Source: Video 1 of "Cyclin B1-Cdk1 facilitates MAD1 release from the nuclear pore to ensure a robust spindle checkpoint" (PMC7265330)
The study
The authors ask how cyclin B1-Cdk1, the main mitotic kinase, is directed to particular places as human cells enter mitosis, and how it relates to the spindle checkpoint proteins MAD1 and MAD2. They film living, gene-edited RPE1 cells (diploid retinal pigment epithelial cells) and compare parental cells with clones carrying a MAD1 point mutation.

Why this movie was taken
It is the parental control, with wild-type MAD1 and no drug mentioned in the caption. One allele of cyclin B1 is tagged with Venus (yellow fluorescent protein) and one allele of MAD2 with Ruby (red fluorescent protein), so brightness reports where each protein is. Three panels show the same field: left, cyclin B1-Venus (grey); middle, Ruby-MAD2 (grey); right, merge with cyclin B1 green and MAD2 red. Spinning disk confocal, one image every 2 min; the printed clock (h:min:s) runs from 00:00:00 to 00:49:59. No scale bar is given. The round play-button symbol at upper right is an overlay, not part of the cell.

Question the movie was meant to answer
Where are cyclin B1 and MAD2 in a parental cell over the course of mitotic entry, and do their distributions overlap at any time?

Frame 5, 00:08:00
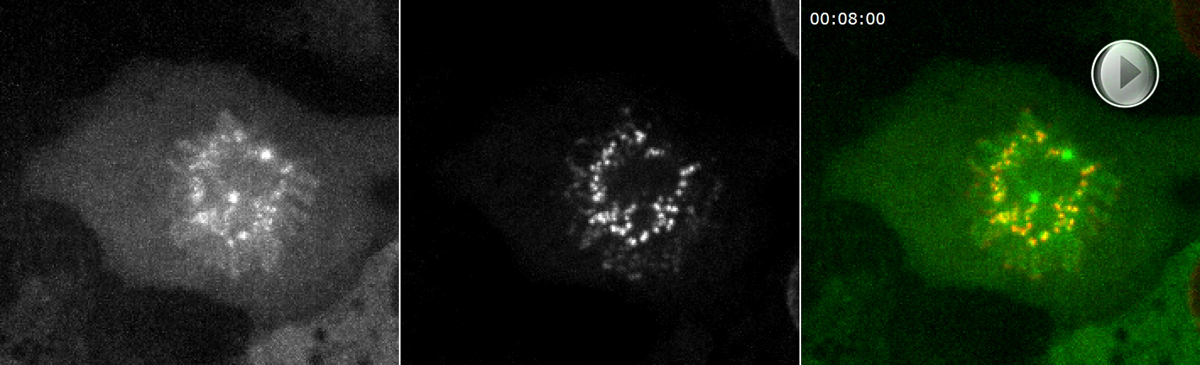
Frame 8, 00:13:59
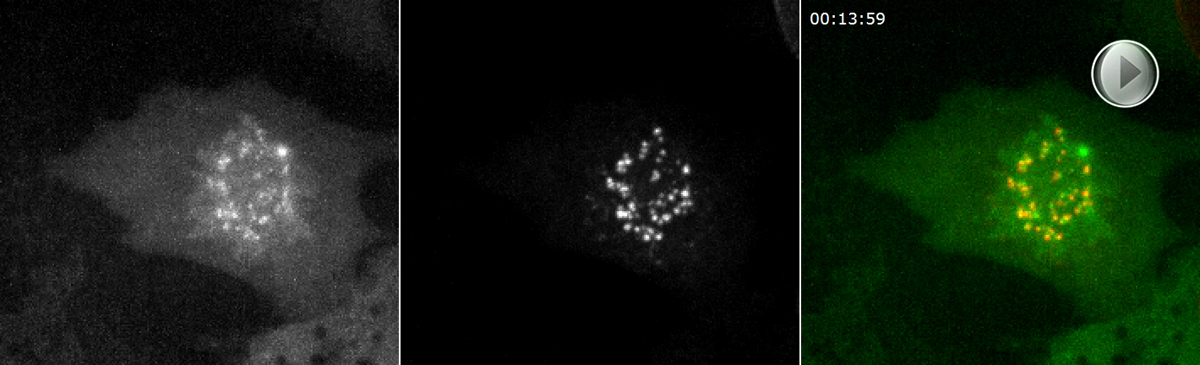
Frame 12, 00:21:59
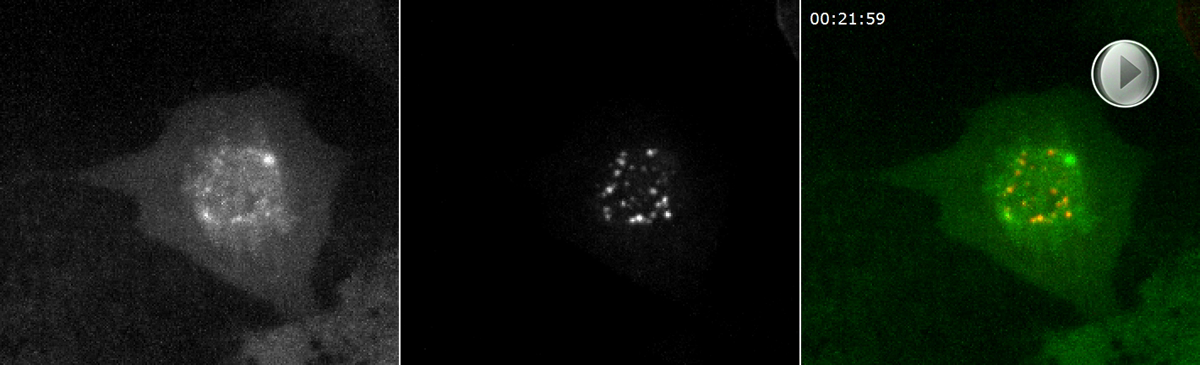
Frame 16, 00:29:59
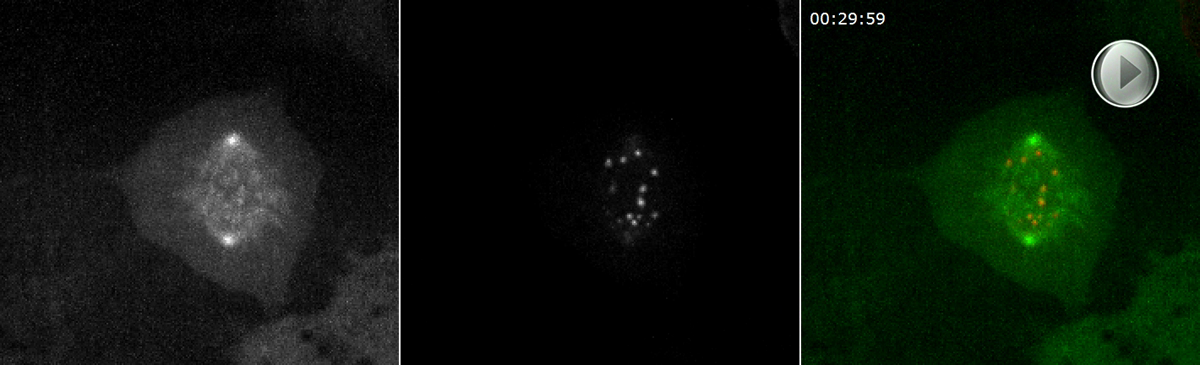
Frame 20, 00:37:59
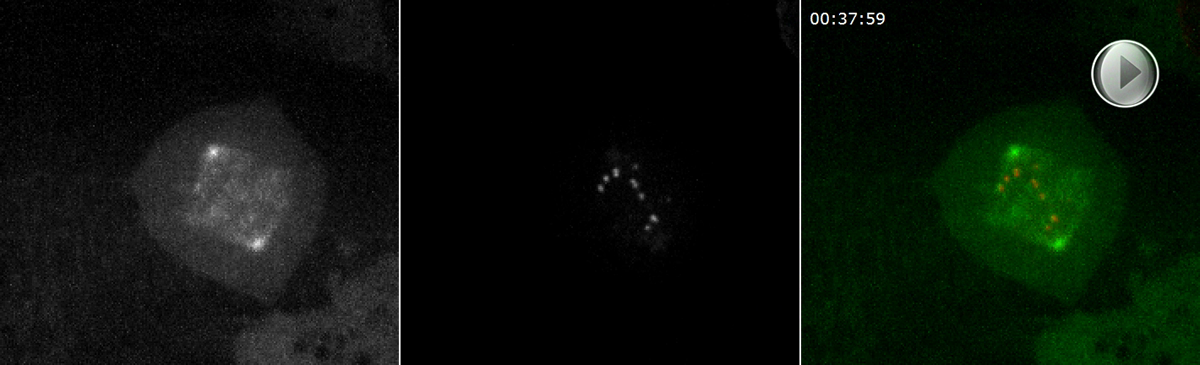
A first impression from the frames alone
Cyclin B1 weakens at kinetochores that still hold MAD2. Seen: kinetochores carry strong cyclin B1 and MAD2 at about 12-14 min. By 30-34 min the surviving foci are still MAD2-positive but only weakly marked by cyclin B1, which stays strong at both poles. The notes put the fall at about half, or about a third after allowing for the neighbour's dimming, while MAD2 per focus changes little. Known: cyclin B1 binds MAD1 and leaves kinetochores on attachment. Inference: cyclin B1 may leave its kinetochore site before MAD1-MAD2 does, giving an intermediate state in which checkpoint protein is present but local kinase is reduced. Alternatives are faster Venus bleaching, early saturation of MAD2 hiding its own fall, or loss of a second, MAD1-independent cyclin B1 pool.

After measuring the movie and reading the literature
Kinetochore cyclin B1 dims relative to MAD2
In one dividing human cell, late chromosome attachment sites carry about half as much cyclin B1 per unit of the checkpoint protein MAD2 as equally bright sites did earlier, but the few sites that could be followed lose both together, and one of two mutants lacking the cyclin B1-MAD1 bond shows a similar change.

Cyclin B1, the activator of the main mitotic kinase, sits on unattached kinetochores largely by binding MAD1, which also carries the checkpoint protein MAD2. The first reader proposed that cyclin B1 leaves before MAD2. The two tests of this that could be run did not support it.

First, single kinetochores. In the four foci followed from frame 14 to 17, cyclin B1 fell in 4 of 4, but MAD2 fell too and their ratio stayed at 0.24-0.25, falling in 2 of 4; from frame 15 to 17 it fell in 1 of 4. Nine links across frames 15-16 show no drop. These are few, overlapping tracks. Second, the MAD1 mutants, where cyclin B1 cannot bind MAD1, should not show the fall. One of two does: Video 3's ratio falls to 0.39 (interval 0.11-0.77; two of its three alternative groupings reach just past 1), while Video 2 shows none (0.81, 0.53-1.24). A nocodazole control, a fluorophore swap and a second untreated parental cell are unavailable.

What is seen, in one of one parental cell, is a population change. Among unsaturated foci of matched MAD2 brightness, cyclin B1 contrast is 22-24 until about 28 min and about 13 from 30 min. The cyclin B1/MAD2 ratio halves between frames 7-9 and 16-18 (0.51, 0.37-0.67), mostly after frame 15, and three background rings agree. The remaining cyclin B1 is above nearby control points.

Two parts of the description need correcting. Bright MAD2 foci do dim, from at least 143 to 72, and most were clipped early. Venus dimming in a neighbour takes the matched cyclin B1 fall down to about a quarter; Ruby dims about as much, from a poorer reference. Projection masking may contribute early but not across the later step.

The simplest reading is that both proteins decline together and that cyclin-B1-poor foci survive: at frame 14, unfollowed bright foci had ratio 0.41 (n=6) against 0.19 for followed ones (n=2), though from frame 15 the difference is small. A non-MAD1 contribution may add to it. Attachment and corona shedding as causes are inferred, not tested.

The source paper uses this movie for recruitment; the text passages, figures and review history consulted give no loss order. Allan 2020 and Alfonso-Perez 2019 already report cyclin B1 confined to unattached kinetochores, and Allan adds the shared corona and a second receptor. Five searches found no timed ratio. What is left as new is one cell's population ratio, not an order of events.

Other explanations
1. Cyclin B1 truly leaves before MAD1-MAD2: about 10%. For: ratio of ratios 0.51 in one cell. Against: tracked ratios do not fall consistently; a similar fall occurs in 1 of 2 mutants without cyclin B1-MAD1 binding.
2. A non-MAD1 contribution (chromosome or second-receptor cyclin B1, bleed-through, background) declining with time: about 20% as the main cause. For: Video 3 falls 9.0 to 3.5; a second kinetochore receptor exists in HeLa. Against: Video 2 does not fall; the parental drop (about 12 units) exceeds Video 3's (about 5), although display scaling differs between movies.
3. Bleaching or display: about 10% as the main cause. For: Venus dimming of 31% covers roughly half of the raw matched fall; MAD2 background is clipped to zero. Against: Ruby seems to dim as much, and the fall is uneven.
4. Saturation hiding an equal MAD2 fall, or projection masking by spindle cyclin B1 (Fig. 2C, matching this movie, is a maximum projection): about 5% as the main cause. Against: unsaturated matched foci show it; local background is flat across the step after frame 15 (2.12 to 2.14) and does not predict contrast (rho 0.04). For: local background rises earlier, 1.79 to 2.14, and up to 90% of the brightest foci are clipped.

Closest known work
Nearest opened: PMC7298293 (Allan 2020, passages). Same: endogenous cyclin B1-YFP in RPE1 appears at unattached kinetochores and disappears; both proteins are in the corona; cyclin B1 and MAD1 compared on attached and unattached kinetochores; a second cyclin B1 receptor. Differs: attachment defined by MAD1 itself; no timed ratio in the passages read.
PMC6446853 (Alfonso-Perez 2019, opened in passages). Same: transient cyclin B1 on kinetochores, exclusive with Astrin, MAD1 as receptor. Differs: no cyclin B1-versus-MAD2 decay seen.
PMC3594322 (opened in passages): chromosome cyclin B1; kinetochores not assessed.
PMC6446832 and PMC7196887: abstracts only.
Left as new: only the halved population ratio in one cell, not a demonstrated order of loss.

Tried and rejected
Raw fall of the ten brightest foci: rejected, MAD2 falls too and was clipped. Sudden loss at bipolar spindle formation: population step present, linked foci do not step. Mutants as a clean negative control: failed in 1 of 2. Longer tracks (frames 12 or 13 to 17): only 1 and 2 survive linking. Lower contrast near poles: weak trend, rho 0.20, p 0.059. Videos 6 and 8 as repeats: rejected for reversine and pore tethering.

